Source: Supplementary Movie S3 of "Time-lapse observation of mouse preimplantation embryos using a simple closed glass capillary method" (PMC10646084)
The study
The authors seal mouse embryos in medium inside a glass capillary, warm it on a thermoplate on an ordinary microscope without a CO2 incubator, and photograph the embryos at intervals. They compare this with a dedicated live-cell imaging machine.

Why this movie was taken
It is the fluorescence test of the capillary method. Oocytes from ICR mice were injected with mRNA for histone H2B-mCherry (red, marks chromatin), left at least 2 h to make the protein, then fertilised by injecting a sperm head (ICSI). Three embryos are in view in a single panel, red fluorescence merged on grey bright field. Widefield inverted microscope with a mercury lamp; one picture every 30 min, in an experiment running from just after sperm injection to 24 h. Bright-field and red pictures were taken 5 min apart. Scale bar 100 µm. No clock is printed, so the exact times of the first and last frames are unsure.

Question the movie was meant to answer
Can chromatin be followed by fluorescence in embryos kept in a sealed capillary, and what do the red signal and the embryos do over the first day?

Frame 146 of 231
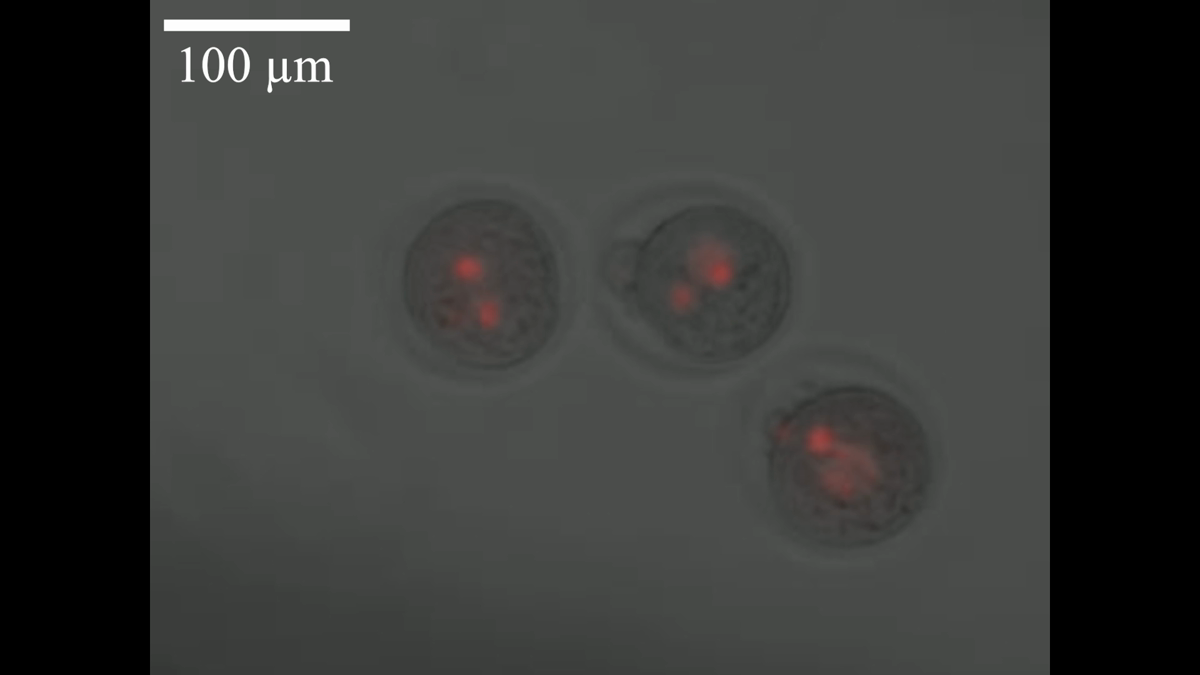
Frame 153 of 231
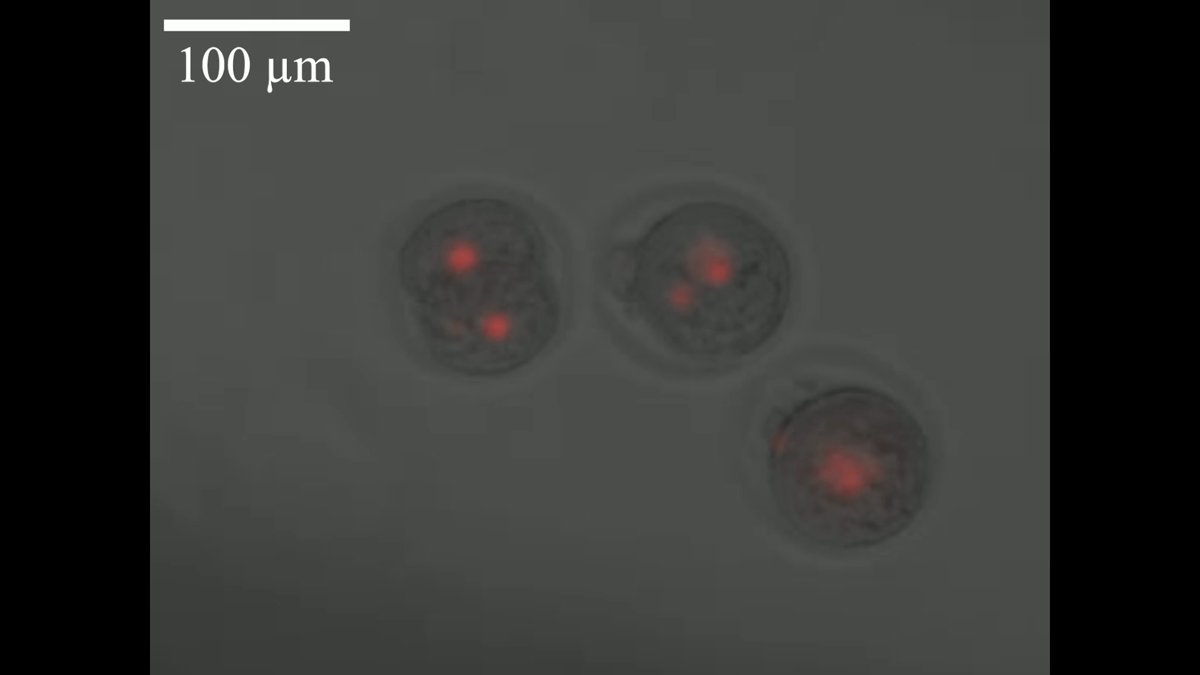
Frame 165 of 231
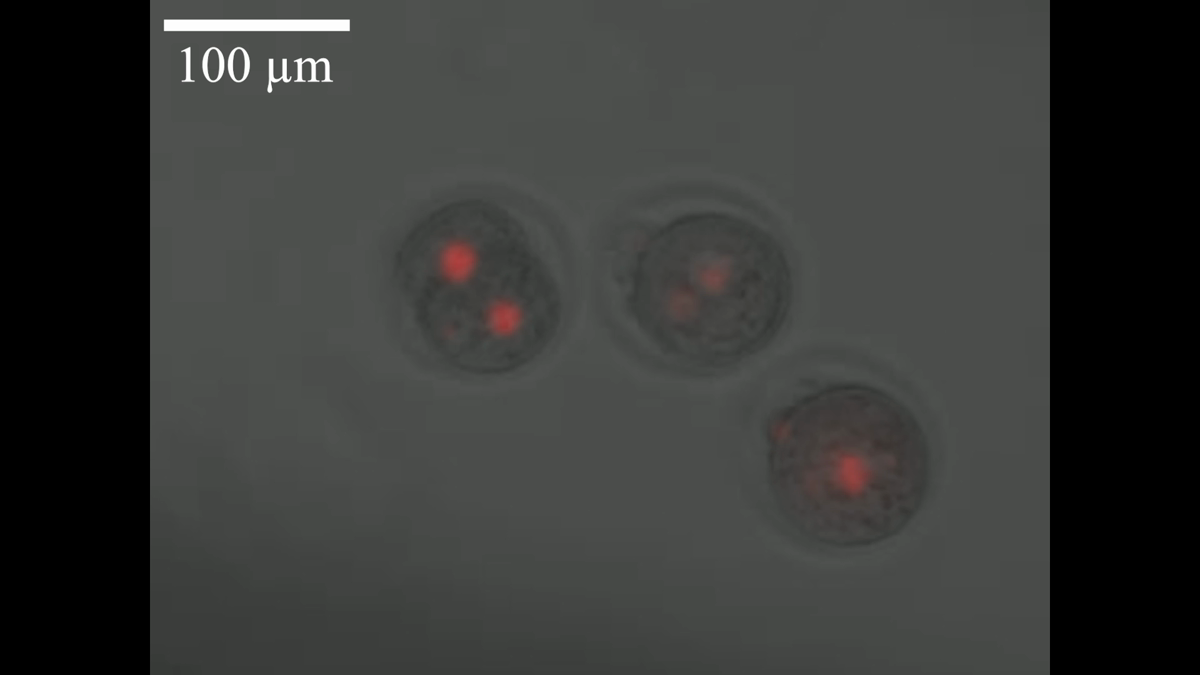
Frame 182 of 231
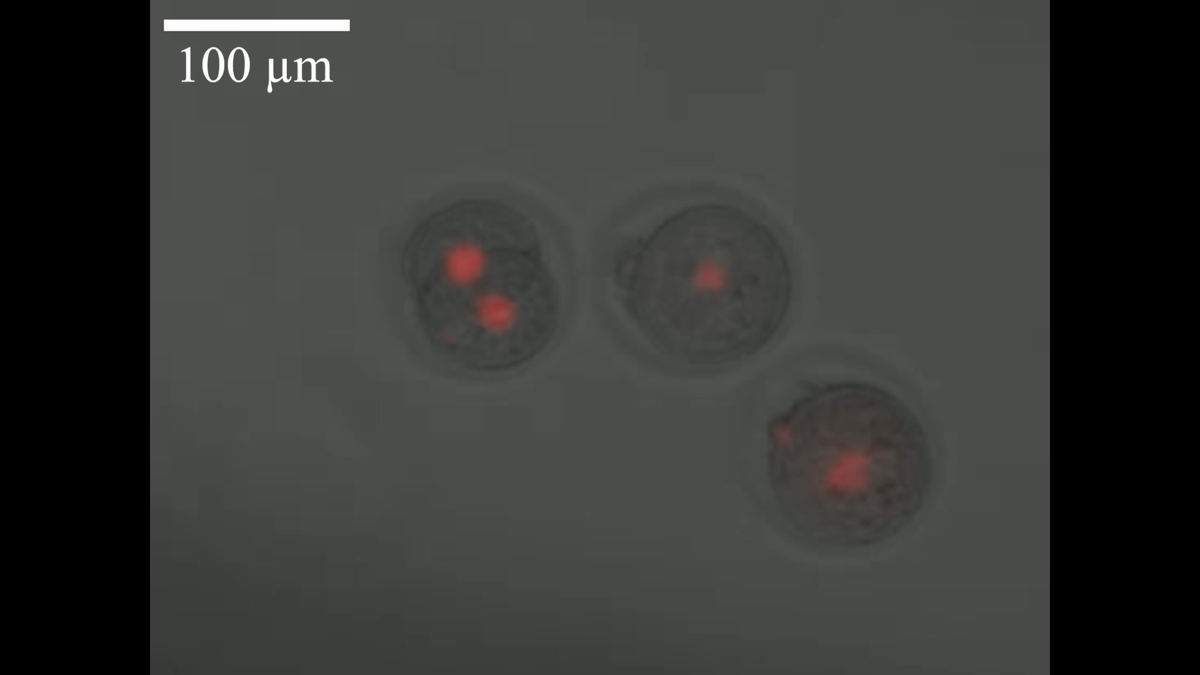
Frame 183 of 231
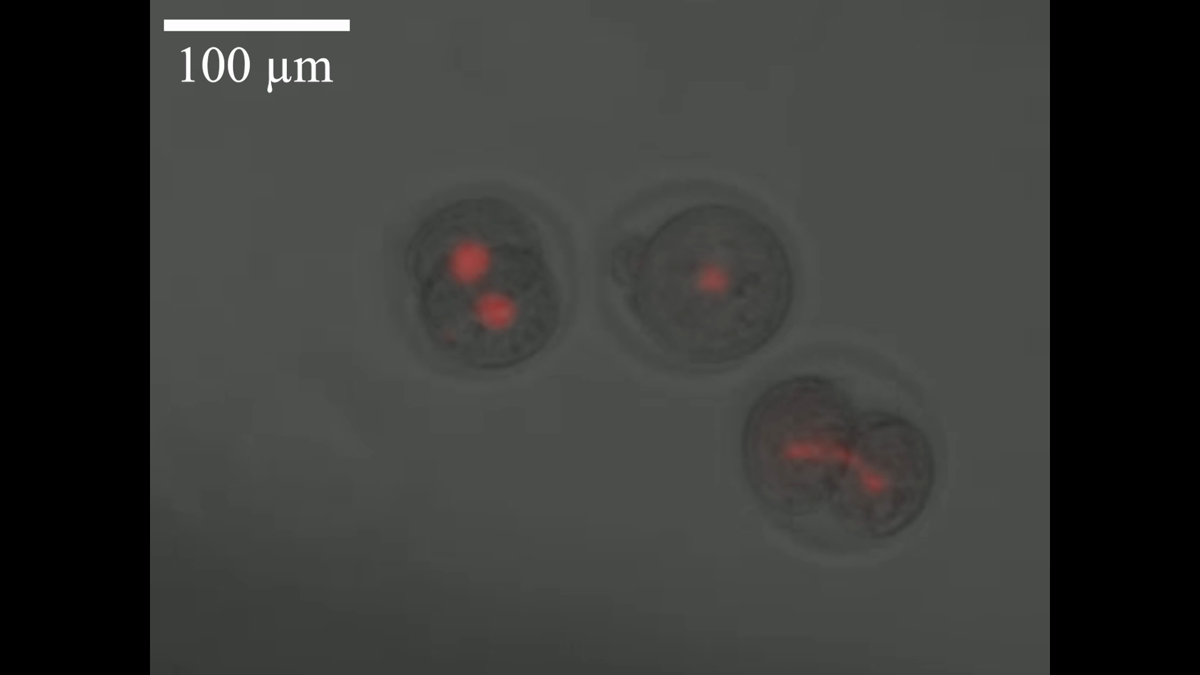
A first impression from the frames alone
The two pronuclei of one zygote seem to enter mitosis out of step, before the division that missegregates. Seen: at frame 143 the lower zygote holds a large bright pronucleus and a small compact one. At frame 146 the large one has dimmed to a ragged cloud and the cytoplasm carries H2B-mCherry haze, while the small mass is still round, compact and bright. By frame 153 one central mass is present. In the middle zygote (frame 165) both pronuclei dim in the same picture. Known: parental pronuclei usually break down close together in time, and each genome first builds its own spindle before the two align. Inference: one genome may have entered the shared mitosis late or in a different condensation state, leaving it poorly congressed, and the same embryo later shows a long mitosis and trailing chromatin. Alternatively the small mass had already condensed and looks bright because it is compact, so the asynchrony could be only minutes. One picture and one embryo cannot decide.

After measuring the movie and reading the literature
Egg and sperm nuclei open out of step
In one fertilised mouse egg of two that could be judged, one picture shows the larger parental nucleus already dissolved while the smaller is still round and bright; this fits the few-minute delay already filmed in cow eggs, and nothing here ties it to the faulty division that followed.

What cannot be decided here comes first. There is no envelope marker, no label for either parent, and no picture between half-hour steps. Whether the small nucleus was closed, and whether delay harms division, are untested.

The first division of a mouse embryo starts with two separate parental nuclei. Their envelopes open, each genome builds a spindle, and the spindles align. The first reader saw one zygote whose nuclei seemed to open out of step before a bad division.

The observation is real, in one picture of one embryo out of two that can be scored. The movie is about 37 pictures, each held about six frames, so frames 146-152 are a single picture. In it the lower embryo's large nucleus has lost 61% of its signal and become a ragged cloud, with freed histone hazing the cytoplasm. The small nucleus, about 27 µm away, keeps its width and has lost nothing: measured on the side away from the cloud it is 15% brighter. The same measure does register opening elsewhere: the middle embryo's small nucleus dims 29% and widens 1.7-fold in the same picture as its partner collapses. One picture later the lower embryo has one central mass. It is not a blended picture, since the left embryo shows a clean anaphase in it.

The simplest reading is that the small nucleus opened later, by anything from almost nothing to just under an hour. Against it, the small mass holds only about one genome's worth of signal, so it may have had little free histone to lose, and no second step of haze could be found. Clustered chromosomes that had not yet spread remain possible. The middle embryo's nuclei also look different from each other in their opening picture, so some mismatch may be normal.

The link to missegregation is not supported. The lower embryo took about 3 h to cleave and its chromatin trailed; published mouse medians to anaphase are 96-111 min, a different end point. But the left embryo, whose timing is unscored, also carried an extra chromatin body through division.

The source paper uses the signal only to locate pronuclei; its text, Fig. 4f and supplement show no such stage. In cattle, 19 of 21 filmed zygotes broke down asynchronously by 2.5-7.5 min, and asynchrony has been proposed to contribute to segregation errors. The other two movies lack fluorescence. What is left is one mouse example of a known kind.

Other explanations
1. Both envelopes open; the small mass is chromosomes still clustered (about 25%). For: signal of about one genome, little soluble excess. Against: size and roundness unchanged from the closed nucleus; the large genome is ragged and the middle embryo's small nucleus spread and dimmed on opening.
2. The small mass is an extra nucleus, with two pronuclei overlapping in the large mass (about 8%). For: eccentric bright spot inside the large mass, also in the middle embryo, not resolved in widefield. Against: about a genome's worth of signal; it lies on the polar-body side, usual for a female pronucleus (established knowledge).
3. Focus or depth effect (about 2%). Against: 61% loss and 15% gain 27 µm apart in one picture, with haze.
4. Editing blend (under 1%): excluded by the left embryo.

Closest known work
Nearest: PMC8563290 (opened), bovine zygotes: asynchronous pronuclear breakdown in 19 of 21 filmed, delay 2.5-7.5 min. Same event; differs in species and time resolution. Left as new: one mouse ICSI example at 30-min resolution.
PMC9528162 (opened), bovine: spindles 50 min apart in a 3PN zygote; authors argue asynchrony contributes to whole-genome missegregation. Same proposed link; multipolar divisions.
PMC6422315 (opened): mouse dual spindles, misalignment giving binucleate cells.
PMC6972754 (opened): mouse H2B-mCherry, misaligned and lagging chromosomes at first mitosis; pronuclear timing not related to it in passages read.
PMC5575289 (opened): mouse first M-phase, medians 96-111 min.
PMC7864974, PMC5945782, PMC8713988 (opened): no asynchronous breakdown in passages read.

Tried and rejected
Two-step haze release: creep after picture 24 no larger than in the left embryo; test weak because the small mass is minor. Gaussian fits: baselines unrealistic (negative), gave +46% lower and +7% middle; replaced by the away-side measure. Compaction as the cause of brightness: width unchanged, not supported. Spill-over as the cause of the gain: +15% remains on the away side, though the haze baseline itself varies (ring 5-7 counts), so the gain is less secure than the absence of loss. Bright-field pronuclear outline: too compressed to score. Lamp jump: left embryo total -3%.

